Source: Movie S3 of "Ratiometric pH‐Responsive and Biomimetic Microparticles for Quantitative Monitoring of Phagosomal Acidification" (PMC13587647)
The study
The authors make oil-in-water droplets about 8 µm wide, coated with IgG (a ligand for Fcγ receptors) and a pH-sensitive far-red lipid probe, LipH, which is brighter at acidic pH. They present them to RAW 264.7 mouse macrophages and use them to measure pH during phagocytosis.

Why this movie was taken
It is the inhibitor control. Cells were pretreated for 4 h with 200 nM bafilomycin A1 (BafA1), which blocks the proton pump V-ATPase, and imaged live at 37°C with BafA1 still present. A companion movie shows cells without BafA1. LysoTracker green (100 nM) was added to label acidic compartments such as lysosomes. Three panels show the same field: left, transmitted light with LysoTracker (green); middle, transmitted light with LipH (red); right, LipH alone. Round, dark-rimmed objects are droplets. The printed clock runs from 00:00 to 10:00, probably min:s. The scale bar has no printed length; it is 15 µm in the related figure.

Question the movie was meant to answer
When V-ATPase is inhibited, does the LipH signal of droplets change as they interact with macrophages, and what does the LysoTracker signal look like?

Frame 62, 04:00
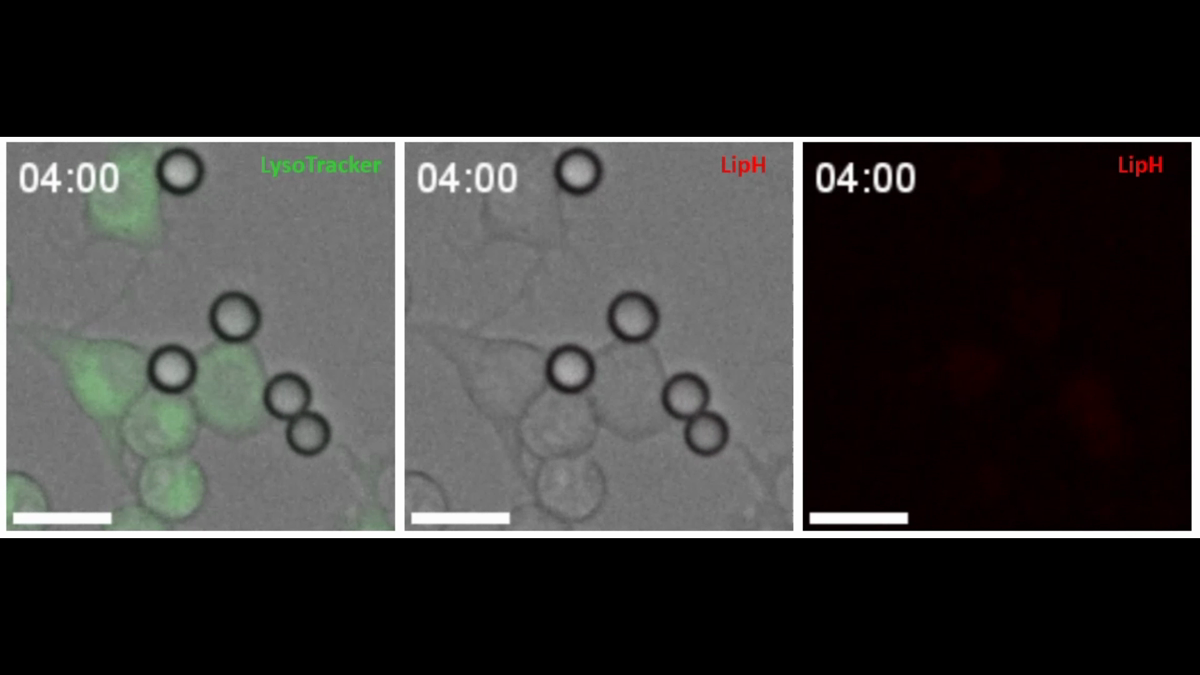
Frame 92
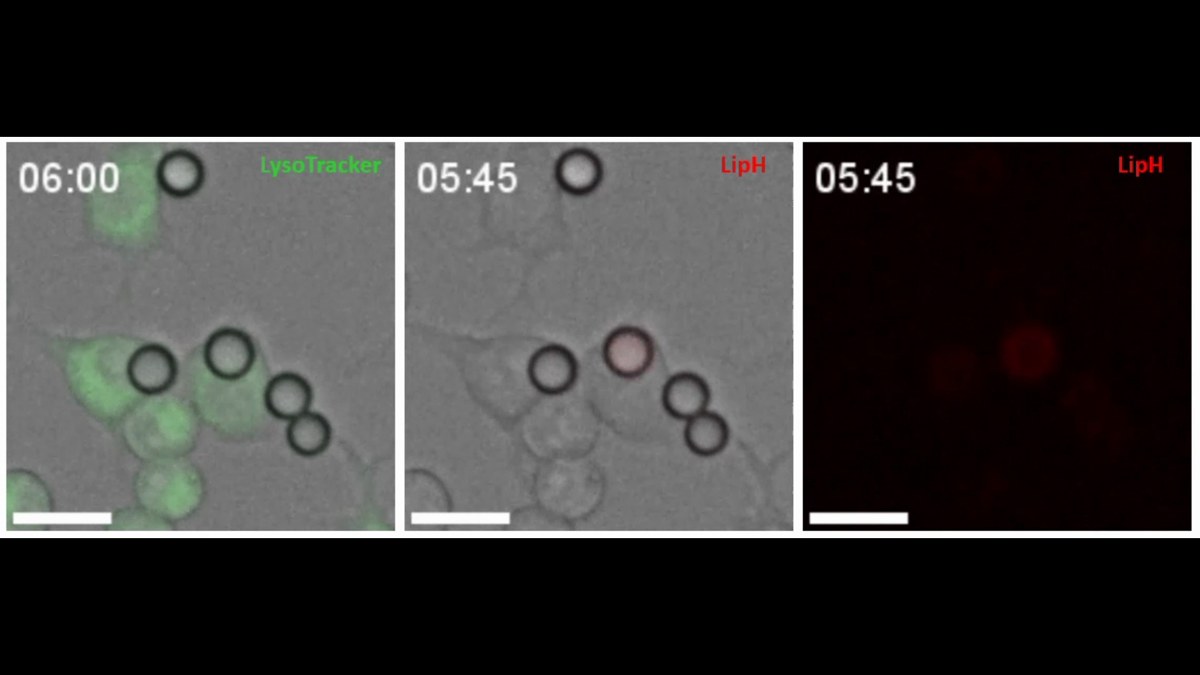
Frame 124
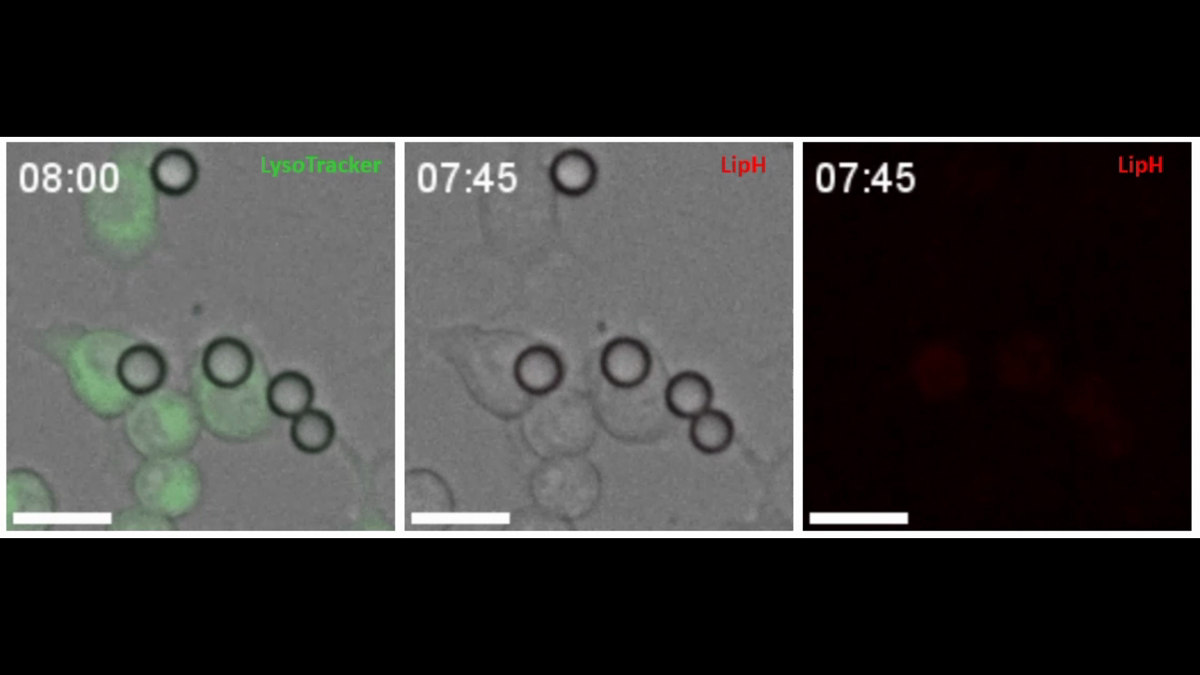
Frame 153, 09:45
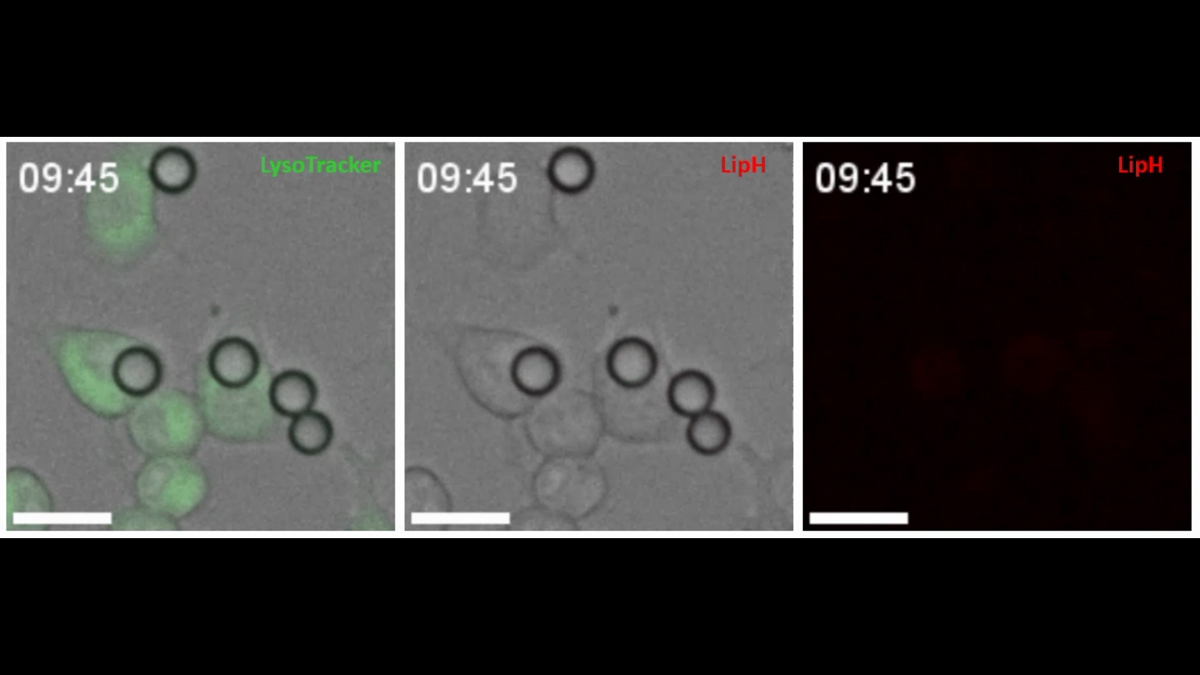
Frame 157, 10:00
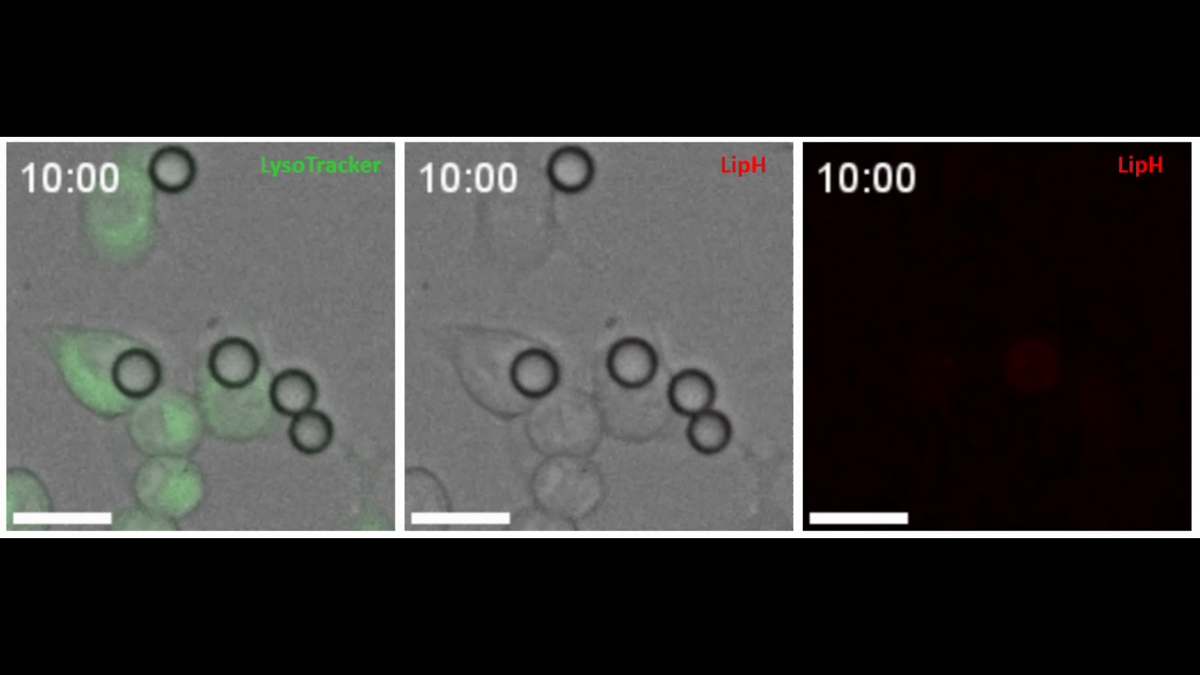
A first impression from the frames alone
LipH swings look partly reciprocal: when the reeled-in droplet dims, the central droplet and even the stationary pair become easier to see. Seen: at 07:15-07:30 LipH is strong on the reeled-in droplet and weak on the central droplet and pair. At 07:45 the reeled-in droplet drops while the central one brightens and the pair is visible again. At 08:15 and 08:45 the order reverses, and at 09:15 all three are comparably faint. The 06:45 image, where both handled droplets are bright, is an exception. Inference: a shared focal-plane wobble, with droplets at different heights, explains a bleaching, unhandled pair regaining visibility better than pH does. This revises my earlier note that the pair only fades. If it holds, much of the apparent LipH gain on the reeled-in droplet comes from focus, which matters for single-intensity readings in this control.

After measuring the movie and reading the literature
One engulfed droplet blinks; no general seesaw
In the single proton-pump-blocked movie, one droplet being pulled in by a macrophage repeatedly brightens and dims several-fold while three untouched droplets mostly just fade, and the apparent trade-off of brightness between droplets is weak and limited to the last minutes.

The decisive tests, a pH-insensitive dye and a z-stack in the same droplets, do not exist for this movie. What follows rests on one compressed movie with five tracked droplets.

The brightness changes the first reader listed are real. The reeled-in droplet is quiet until 04:00, jumps at 04:15 and then ranges from 4 to 34 grey levels. It makes 16 of 24 steps larger than five levels; the central droplet makes 5, the unhandled top droplet 1 and the pair none.

The seesaw is much less secure. From 06:45 the pair moves opposite to the reeled-in droplet (rho -0.68), but that is the window the claim came from, and earlier windows give -0.07 to -0.39. Over the full handled period it is -0.43, and the central droplet shows no relation. At 06:15 four of five droplets clearly fall together. The pair's scatter does not grow when the blinking begins. A small coupling, perhaps from compression, remains possible.

Shared focus is a poor explanation for the large swings. The probe image keeps the same radius bright and dim, and the left transmitted-light image does not change in step. Simulated droplets need about 4 um of defocus to dim strongly, with a filled centre. In the data the centre-to-ring ratio is unrelated to brightness on average, but individual frames do differ beyond noise (08:00, 09:30, 10:00). A plane error in the probe channel, or droplet rotation, may therefore contribute; stacks used 3 um steps.

I favour a reversible change at the surface of a droplet being handled by a cell, such as local pH in a leaky cup, at about 50%. It is strong in one of two handled droplets. The untreated movies only partly help: one droplet in S1 shows one 29% probe dip with the reference dye and a faint free droplet unchanged, whereas all six internalised droplets in S2 are steady.

The source paper already reports flickering in untreated cells and describes bafilomycin droplets as showing negligible enhancement on average. I could not open its figures, so the spread in Figure 4E is unseen. Reversible pH flashes are known around Candida hyphae, and narrow gaps can confine protons. What is left as new is sustained flicker of one droplet under bafilomycin. Whether it is pH, and whether it is independent of the pump, is untested.

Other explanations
1. Shared focus wobble (first reader), about 10%. For: late A-pair anticorrelation; frame-to-frame changes in A's centre/ring ratio. Against: radius and transmitted focus unchanged, profile unrelated to brightness, pair no noisier while A blinks, A-B zero overall.

2. Plane error or choice in the LipH channel only, about 15%. Methods state 3 um z-steps. It would escape the transmitted test. Against: constant LipH radius; neighbours move by only 1-3 levels. The passages read do not say which plane or projection is shown.

3. Droplet rotation or redistribution of a patchy coat, about 12%. For: B's 06:45-07:00 signal is patchy, varying centre/ring. Against: A's whole ring mostly scales.

4. Non-pH probe environment (membrane contact): included in the best reading, not separable.

5. Autoscaling or illumination, about 3%. Against: steady background (8.8-9.7), panel maximum 25-59, swings not common to all. The 06:15 drop is common to A, B, C and E, so a small global part is allowed.

6. Video compression or chance for the small reciprocity: likely but not tested directly. A's own swings also appear in the separately drawn middle panel (r 0.86).

The remaining roughly 10% is unassigned.

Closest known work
Nearest: PMC13587647 (source, opened): same droplets and cells, already reports LipH flickering before stabilisation in untreated uptake. Left as new: one droplet flickering repeatedly for nearly six minutes with BafA1 present.

PMC6134096 (opened, passages): reversible "pH flashes" (transient proton leakage) in macrophage phagosomes holding Candida hyphae, ratiometric, imaged every 2-5 s; concanamycin A causes rapid alkalinisation of acidic RAW phagosomes. Same: abrupt reversible single-phagosome changes. Differs: alkaline flashes from an acidic baseline with hyphal membrane tears; no flashes under pump block in the passages read.

PMC7829662 (opened, passages): review; alkaline oscillations in M1-like phagosomes and proton leak pathways. Differs: no acid flicker under pump block in the passages read.

PMC9680789 (opened, passages): a 20-35 nm gap between phagosome membrane and particle slows proton diffusion, with local rupture, giving stable gradients. Supports the possibility of a small confined volume; differs: stable gradients, not flicker.

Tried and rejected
Reciprocity across the whole handled period (A-B zero, A-pair weak). Focus tested by transmitted light, LipH radius, centre/ring ratio and a shell simulation: not supported as the main cause, though the ratio varies between frames. Autoscaling, illumination and background coupling. Transmitted metrics from the middle panel correlated with A's LipH (rho 0.59-0.71) but not in the left panel, probably overlay leakage. My first report said the profile never changed; the per-frame check shows that was too strong. Extra S1 test: a faint free droplet did not dip. S2's last time point is a loop restart and was left out of step statistics. Figure viewing failed.

